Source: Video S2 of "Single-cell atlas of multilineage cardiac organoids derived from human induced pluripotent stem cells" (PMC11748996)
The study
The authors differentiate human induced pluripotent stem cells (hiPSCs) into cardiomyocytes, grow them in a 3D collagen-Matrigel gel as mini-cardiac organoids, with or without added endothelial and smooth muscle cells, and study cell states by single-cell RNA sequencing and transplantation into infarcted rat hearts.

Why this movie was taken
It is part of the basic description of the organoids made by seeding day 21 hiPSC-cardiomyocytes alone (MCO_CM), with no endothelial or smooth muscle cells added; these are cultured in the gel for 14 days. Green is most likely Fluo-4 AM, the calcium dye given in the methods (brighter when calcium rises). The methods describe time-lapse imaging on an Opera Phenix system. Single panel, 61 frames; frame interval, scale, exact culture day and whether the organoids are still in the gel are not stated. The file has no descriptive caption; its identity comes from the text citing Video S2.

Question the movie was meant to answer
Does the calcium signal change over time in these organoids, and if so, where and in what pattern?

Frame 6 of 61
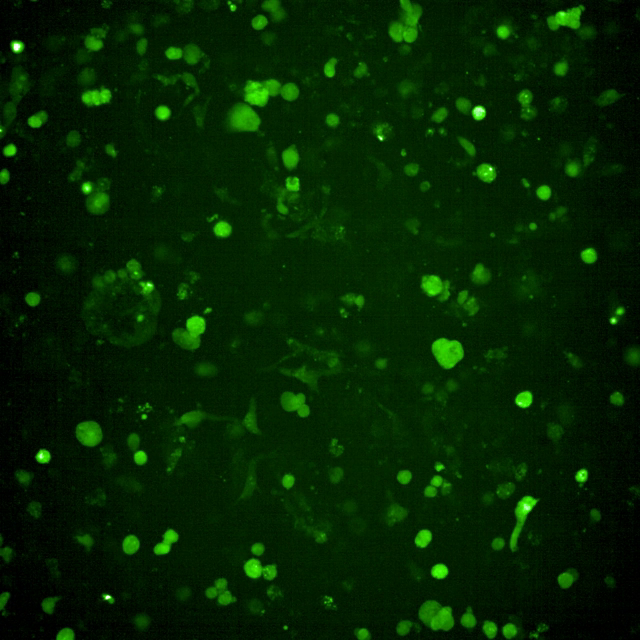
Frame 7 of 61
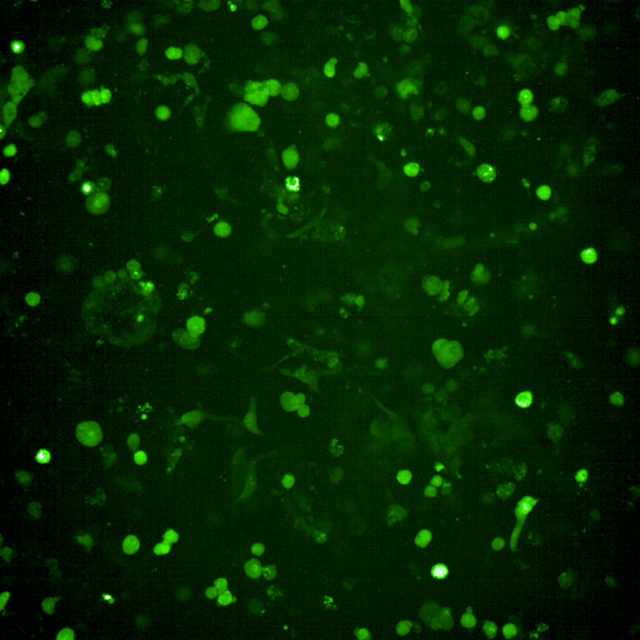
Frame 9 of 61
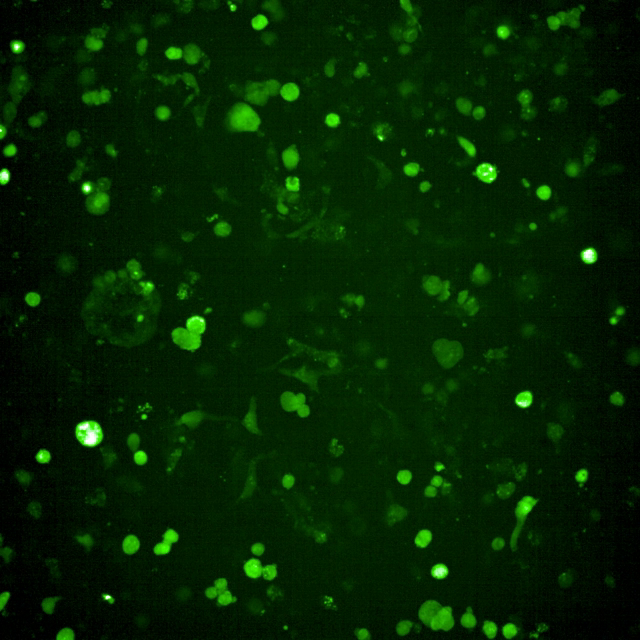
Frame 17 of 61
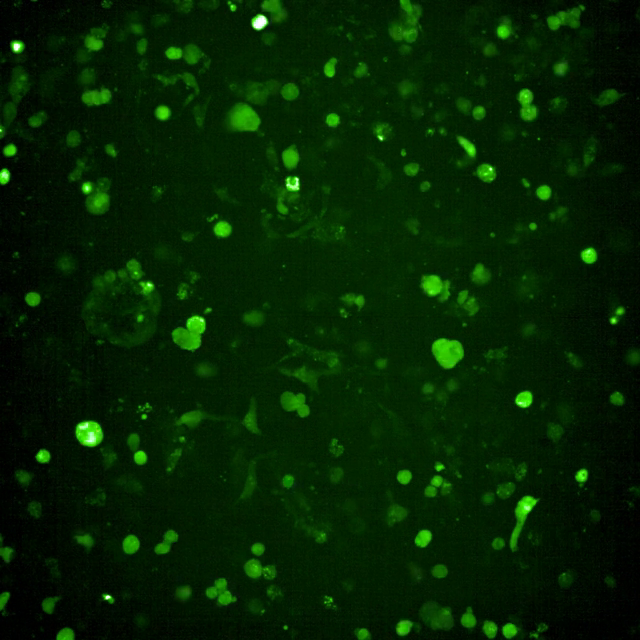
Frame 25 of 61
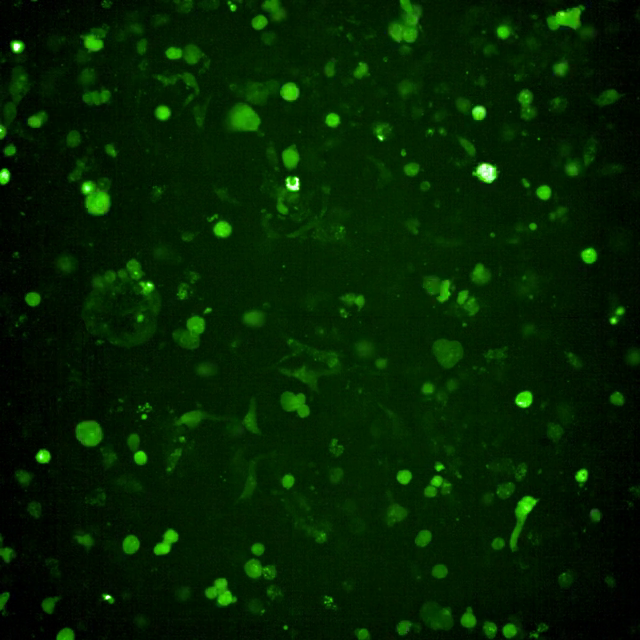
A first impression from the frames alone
Hollow-looking body fires as a shell, with an inner band active and most rim cells much less so. Seen: the scalloped wall lights all round within one frame step at 19, 27, 36, 39 and 46 and recovers by the next examined frames; a band crossing the dark interior lights with it, while most attached small cells change less. Inference: a coupled cardiomyocyte shell around a cavity with a strand inside would be a chamber-like form made from cardiomyocytes alone. One giant vacuolated or fused cell is the main alternative.

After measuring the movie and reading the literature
A ring-shaped heart-cell body flashes as one unit
In a gel grown from lab-made human heart muscle cells, one large ring-shaped body with a dark middle flashed with calcium around its visible wall, along an inner strand and in two of six small cells on its rim, eight times out of eight; whether it is a hollow group of cells or one giant cell was not tested.

What could not be tested comes first. The movie has one plane, no nuclear or membrane marker and beats about one frame long, so it cannot tell a hollow group of cells from one giant cell, nor time a front across it. Everything here concerns one body.

That body is a real unit. In 8 of 8 events the eight wall sectors that can be measured cleanly brighten together, as does the band across the interior. The upper wall, crowded by bright cells, follows less clearly. Only cells attached to the body share its timing, and shifting the trace in time leaves none; the nearest free pair beats independently. Lighting changes and drift are out.

Of six rim cells measured, two brighten at every body event (8 of 8 over the previous frame; 7 and 4 of 8 by a strict rule), and four mostly do not. So 'most rim cells much less' is right for four, but hides two that belong to the unit.

The beat is not uniform inside the body. In three weak events, which I take as frames late in a beat, band and left wall outshine the right wall two- to fourfold. One frame after four of eight events band and left spot are still raised; the right wall never is. Slower recovery there is the simplest reading. Frame 19 leans the other way, but it is one frame with compression blocks.

Is it hollow? The dark interior also rises, at 0.28-0.50 of the wall, and this is not sideways blur, since signal just outside the wall is nil. Active material must lie above, below or within. A closed shell fits; so does a solid body taking up dye poorly at its centre. I found no narrowing of the outline, so a working chamber is unsupported.

I hold a coupled multicellular shell or vacuole-rich group at about 50%, a giant vacuolated cell at 35%. The paper's sections feed both: troponin or MLC2v rims around voids, with strands, holding one, two or several nuclei. The authors call the bodies highly compact, draw them solid and plot no calcium for this culture. The supplementary pictures could not be opened.

The nearest opened paper, PMC9773542, has chambered organoids with calcium transients, but from progenitors with several lineages. What is left as new is the joint firing of one such body with a strand and chosen rim cells. Joint firing is not special in itself: distant patches in this field also fire together. This is a modest new case of a known kind; a confocal stack with nuclei and membranes would settle it.

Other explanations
1) One giant vacuolated or multinucleate cell, about 35%. For: Fig 2D shows voids and crossing strands around one or two nuclei or a clump. Against: size in cell widths and two distinct rim cells in step; but a giant cell with two coupled neighbours would look the same. 
2) Solid body with a dye-poor or out-of-focus centre, about 13%. For: the interior rises at 0.28-0.50 of the wall and not by sideways blur. Against: the inner band takes dye and reaches dF/F 1.8; dark zone sharply edged. Not excluded. 
3) Frame-wide lighting, drift, codec or chance, under 2%: other objects keep other times, circular-shift maximum 0, free sectors 8 of 8. 
4) Light spill into the two rim cells, under 5%: cell (135,263) stands off the wall with non-following cells between, and dF outside the wall falls to 0 within 6-9 px where measured, at bottom and left. 
5) Timing split: travelling front about 25% (frame 19 is the only frame on the opposite side and has codec blocks); dye saturation about 15%, which cannot by itself explain the residue after 4 of 8 events.

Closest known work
Nearest opened: PMC9773542 (passages), chambered cardiac organoids from hESC with a central cavity, cardiomyocytes and smooth muscle around it, and GCaMP6s transients. Same: cavity plus spontaneous calcium. Differs: grown from progenitors with several lineages, large cell numbers. Left as new: one small body from re-seeded day-21 cardiomyocytes with strand and selective rim cells firing together, and regional timing. 
PMC11748996 (opened; source): same cultures, hollow forms pictured, no calcium by region. 
PMC13248853 (passages): micropatterned cardioids with cavities lined by endothelium and foregut, calcium and voltage recorded. 
PMC10786677 (passages): hiPSC-CM and HUVEC clusters in fibrin-collagen; lumens are endothelial. 
PMC4503387 and PMC7070090 (abstracts only, not opened): cardiac microchambers under confinement; calcium waves in hiPSC-CM rings. 
The title and abstract searches found no closer case.

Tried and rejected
Measurements against the reading: interior rises at 0.28-0.50 of wall with no sideways halo; band residue only after 4 of 8 events, and little after the largest; rim cell (135,263) passes the strict rule in only 4 of 8; upper wall sectors 1-8 of 8; no consistent outline shrinkage, one sector's threshold unreliable. 
Travelling front: plane-fit x slopes -0.33 to -0.14 in weak events, -0.09 at 39, about 0 at 27, 36, 46, +0.12 at 19; fits slower decay as well. 
My earlier reading of the interior signal as out-of-focus wall light is narrowed: sideways blur is out; light from wall above or below remains possible. 
Special synchrony: rejected; other separate patches share frames near 7, 21, 26, 37, 53. 
Second hollow body: none seen by eye. Scale and interval for S2 not given; intervals of 8, 9, 8, 9, 3, 7, 12 frames may be undersampled.

